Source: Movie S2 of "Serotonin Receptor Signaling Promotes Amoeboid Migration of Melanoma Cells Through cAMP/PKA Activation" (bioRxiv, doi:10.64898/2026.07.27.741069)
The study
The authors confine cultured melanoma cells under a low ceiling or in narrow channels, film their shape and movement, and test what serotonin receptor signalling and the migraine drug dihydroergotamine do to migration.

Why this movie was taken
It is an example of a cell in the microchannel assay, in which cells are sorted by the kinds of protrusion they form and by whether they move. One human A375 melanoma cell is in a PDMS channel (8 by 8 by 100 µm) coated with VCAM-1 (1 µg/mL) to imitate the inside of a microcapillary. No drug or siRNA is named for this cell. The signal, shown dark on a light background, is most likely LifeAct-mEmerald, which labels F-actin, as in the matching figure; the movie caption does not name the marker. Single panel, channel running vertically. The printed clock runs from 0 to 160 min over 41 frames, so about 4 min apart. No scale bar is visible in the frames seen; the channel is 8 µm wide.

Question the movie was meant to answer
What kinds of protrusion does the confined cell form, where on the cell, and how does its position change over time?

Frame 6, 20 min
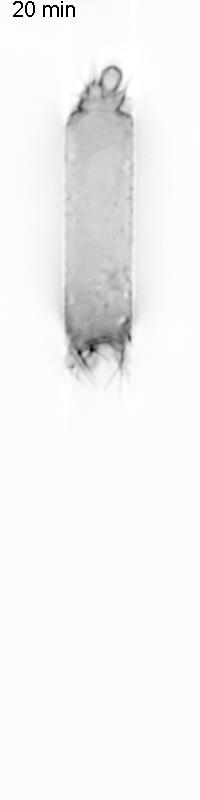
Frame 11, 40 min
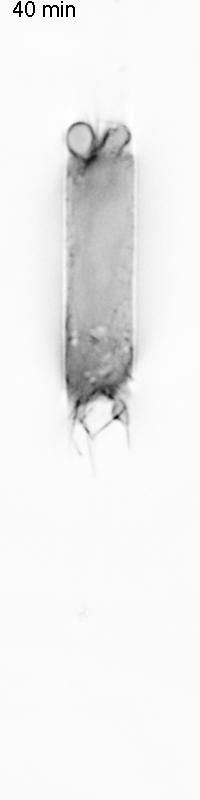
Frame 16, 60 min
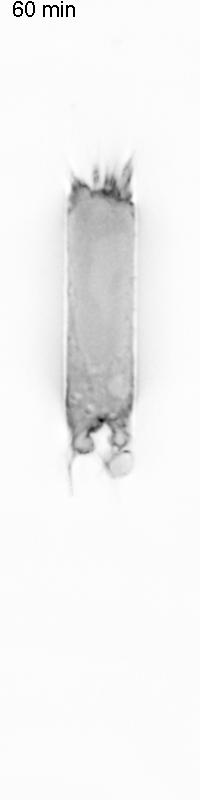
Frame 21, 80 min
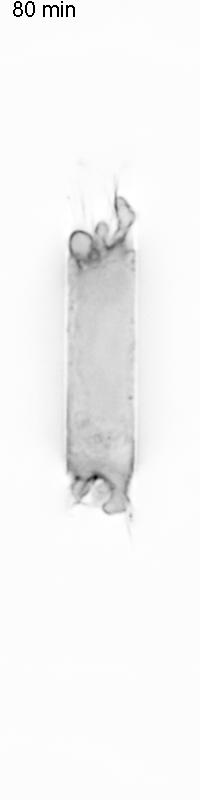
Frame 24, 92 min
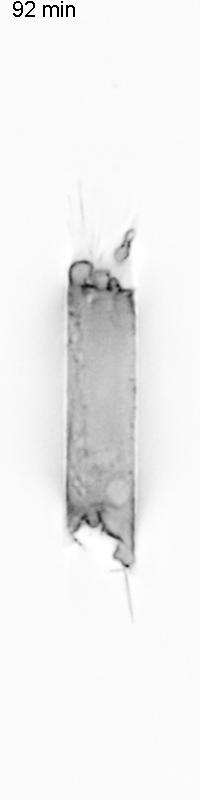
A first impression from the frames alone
F-actin enrichment shifts from the front to the rear during migration without a change of direction. Seen: early (about frames 4-15) the front cap and its flanks are darker than the rear body, and the rear is mostly a thin-edged dome or flat edge. After about frame 16 the front body becomes paler, and from about frames 24-31 onward the rear edge is a dense, crumpled F-actin band. The cell keeps moving the same way. Inference: the cell may change from a front-rich state to a rear-contractile state, with the stall and surge at 40-64 min as the transition. The notes treat the cell as one steady mode. Focus, bleaching or cell tilt could contribute.

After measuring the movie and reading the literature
Actin signal drifts rearward in one melanoma cell
In one melanoma cell moving along a narrow channel, the actin-marker signal behind the front edge fades over 160 minutes relative to that near the back while net movement stays in one direction, but uneven lighting across the image could explain much of this.

The tests that would settle this finding cannot be run: there is no flat-field image, volume dye, raw stack, nuclear or myosin marker, and no second channel cell. A lighting correction that could be run went partly against a biological reading.

A single A375 melanoma cell moves down an 8-µm channel for 160 min, blebbing at both ends without reversing its net direction. The first reader proposed that F-actin moves from front to rear as the cell changes to a rear-contractile state.

The rearward drift is in the pixels. LifeAct signal a few micrometres behind the front, divided by that inside the rear, exceeds 1 in 15 of 15 early frames (1-15) and is below 1 in 18 of 18 late frames (24-41), with means of 1.47 in frames 1-8 and 0.83 in frames 24-41. Uniform bleaching and display scaling cannot do this, and neither the walls nor the front vacuole accounts for it. The front loses more than the rear gains.

The rest of the description fails. The rear cortex stays near three times mid-cell signal (3.09 early, 3.15 late), with at most a weak rise (rho 0.27, p 0.09; 16 of 18 late frames above the early median). The rear was already crumpled by frames 8-9. The ratio drifts rather than steps through the stall and surge, although a line bending near frame 20 fits best. After detrending, speed and ratio are unrelated (rho -0.08). Contractility was not imaged.

The cause is open. The cell crosses most of the field, so a screen-fixed lighting curve would also make the ratio drift. A 23-28% fall-off near the frame top, which is plausible, removes the cortex and inner-cell trends and roughly halves the body shift; a 46% fall-off removes the body shift. Against lighting as the whole story, the change is greatest in subcortical cytoplasm and smaller at the cortex, where a smooth field predicts more, and the field that flattens the body makes the cortex trend the other way. Time and position correlate at 0.997, so they cannot be truly separated. The pale central zone also moves forward, so moving nucleus or organelles could shift signal without F-actin moving.

No other movie tests it. Fig. 2C shows five times of apparently this cell without comment; Fig. 3G-H give only phenotype fractions in channels. Front/back F-actin alternation without reversal is known in leukocytes, with a speed link (PMC4197085). If real, this is a slow case of that kind in one tumour cell.

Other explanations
1) Uneven illumination or collection as the main cause (40%). FOR: the cell crosses most of an 800-px field; one field coefficient cuts profile SSE 9.47 to 3.54; 23-28% fall-off removes cortex and inner trends and about half of the body shift, 46% removes it all; Methods name critical illumination. AGAINST: a cell-frame time term fits better (SSE 2.74; 2.36 with field), though residuals are not independent; no one quadratic field fits body, cortex and inner bands together; a field of other shape was not excluded. 2) Focus drift, tilt or deconvolution (10%). FOR: deconvolved images; wall halo ratio also moves (1.09 to 0.69) but is not an independent volume measure. AGAINST: edge sharpness stable at both ends. 3) Uniform bleaching or linear display scaling alone (<2%): cannot change a within-frame ratio. 4) Switch from front-rich to rear-contractile state (about 5%). FOR: front pool falls, rear body rises in 18 of 18 late frames, centre speed 0.21 early and 0.30 µm/min late. AGAINST: no clear rear cortical gain, no step, blebs at both ends, no myosin marker; speed versus ratio rho -0.34 disappears after detrending (-0.08, p 0.63).

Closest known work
Nearest: PMC4197085 (opened by find): medaka leukocytes alternate F-actin enrichment between front and back while migrating directionally, checked against a membrane marker, rear enrichment going with speed boosts. Same: front/rear shift without reversal. Left as new, if real: a slow, one-way drift over 160 min in a channel-confined tumour cell, without a speed link. PMC7849737 (opened): Dictyostelium actin moves from front to uropod in narrower channels; compares widths, not time. PMC11068741 (opened): THP-1 in VCAM-1 channels has contractile myosin-rich rear, same lab; other cell type. PMC8423822 (opened): A375-M2 in 8x8-µm channels bleb at both ends with myosin at both; no time shift in passages read. PMC12338549 (opened): A375 hybrid cells in VCAM-1 channels; no ratio in passages read. PMC5863766 (opened): rear- or front-driven initiation in Dictyostelium. PMC4749554 (abstract only): switching of mesenchymal modes.

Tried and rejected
First edge rule misplaced the rear on filopodia in frames 30-32, giving false cap ratios near 3; replaced, still imperfect at frames 31-32, so cortex was remeasured in a wider window. Front vacuole as cause: rejected. Uniform bleaching/scaling as sole cause: rejected. Empty-channel background as lighting map: uninformative, 3-5 grey levels. Switch at the stall: not supported. Speed link: gone after detrending. Illumination: my first draft rated it 25-30%; the correction test raised it to 40%.

